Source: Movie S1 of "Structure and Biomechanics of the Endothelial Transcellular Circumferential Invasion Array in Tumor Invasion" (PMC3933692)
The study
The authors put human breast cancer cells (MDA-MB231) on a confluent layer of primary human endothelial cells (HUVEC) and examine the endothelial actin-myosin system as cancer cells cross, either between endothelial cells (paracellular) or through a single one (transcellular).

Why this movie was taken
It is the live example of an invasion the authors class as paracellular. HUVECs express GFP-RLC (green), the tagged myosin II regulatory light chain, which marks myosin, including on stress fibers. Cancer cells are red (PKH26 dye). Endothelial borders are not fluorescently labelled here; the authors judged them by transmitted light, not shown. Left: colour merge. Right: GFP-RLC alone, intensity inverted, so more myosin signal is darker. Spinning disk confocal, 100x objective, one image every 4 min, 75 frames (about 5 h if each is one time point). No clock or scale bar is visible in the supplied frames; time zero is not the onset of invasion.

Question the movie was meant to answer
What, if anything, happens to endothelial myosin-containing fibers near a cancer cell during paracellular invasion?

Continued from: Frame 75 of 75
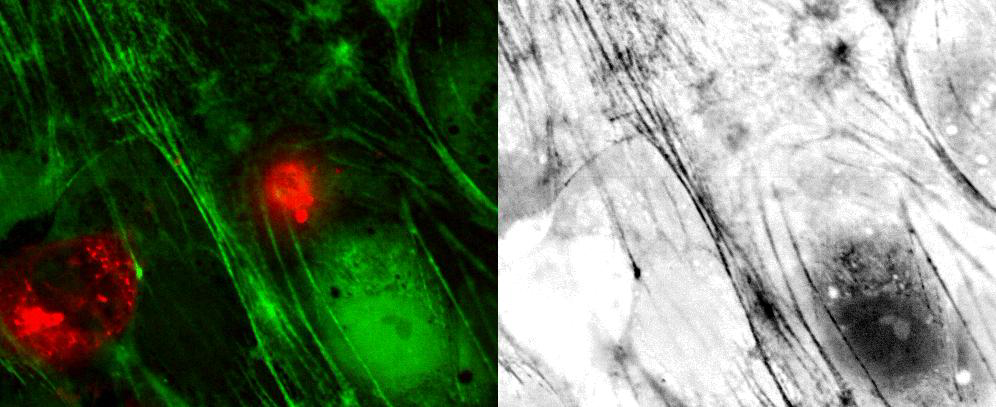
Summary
The endothelial monolayer is a tensioned sheet in which myosin II loads stress fibers and cell margins. A cancer cell has to part it, push its nucleus through and spread beneath. Up to about 72 min, the endothelium gathered myosin into nodes beside the cancer cell, and a thin fiber bowed along its edge beside a narrow myosin-free slit. From about 80 to 108 min that slit became a broad oval opening, while fine fibers nearby faded and bundles remained at its margins. The cancer cell spread a sheet under one margin strand, moved its internal membranes across by 156 min, and probably its nucleus between about 160 and 188 min. At 164–168 min, with the nucleus at the strand, the strand's myosin signal almost vanished; it was back by 172 min and about sevenfold above its 156 min level by 188 min. The opening narrowed as the cell left and was closed or nearly closed by about 212 min. The strand became a straight cable, then splayed into parallel fibers by 296 min. New fibers formed in the neighbouring endothelial cell, although myosin remodelling was widespread throughout, and a new myosin-free slit opened near the cancer cell's front after about 270 min.

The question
Partly answered. Endothelial myosin fibers near the invader were bent, displaced and locally lost, while others persisted or strengthened. Frame 19 shows the curved fiber; frames 26–33 show thinning of the nearby mesh and fibers bounding the opening. Frame 40 shows a dense but incomplete cap and a thin margin strand; frames 42–43 show that strand reduced to traces, and frames 44–58 its return as a thick cable over the passage site. Frames 65–75 show fibers rebuilding. No complete myosin ring appeared in this plane. The movie cannot show that the cancer cell caused these changes, because distant fibers also remodelled and focus drifted. Nor can it independently confirm the paracellular route: there is no border marker, and the authors' transcellular example forms a similar oval hole.

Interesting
1. The cancer cell's internal-membrane mass crossed before a dye-poor area, probably its nucleus, which narrowed at the margin strand (frames 40–48). A subendothelial sheet followed by nuclear squeezing and tail detachment is also reported for melanoma cells, yet lowering lamin A/C in melanoma and breast carcinoma lines did not increase crossing [PMC8157058]. The nucleus may therefore deform here without limiting passage. Moderately sure of the order; a nuclear label with three-dimensional imaging would test it.

2. The margin strand lost nearly all its myosin signal exactly as the nucleus crossed, then recovered within about 4–8 min and thickened while the other rim closed toward it (frames 40–53). It may have been broken and rebuilt, stretched, or lifted out of focus. Neutrophil crossing is closed by contractile actomyosin around the pore [PMC4737874], but no complete ring appears here. The dip and closure are fairly certain, the mechanism less so. A VE-cadherin label, z-stacks, laser cutting of the strand and local myosin inhibition would separate these readings.

3. The separate dyed body stayed on the original side of the strand while myosin patches formed and dispersed beside it (frames 48–65). Contact alone may trigger brief contractile pulses. Low confidence, since depth changed; calcium or RhoA reporters, with inert beads as controls, would test it.

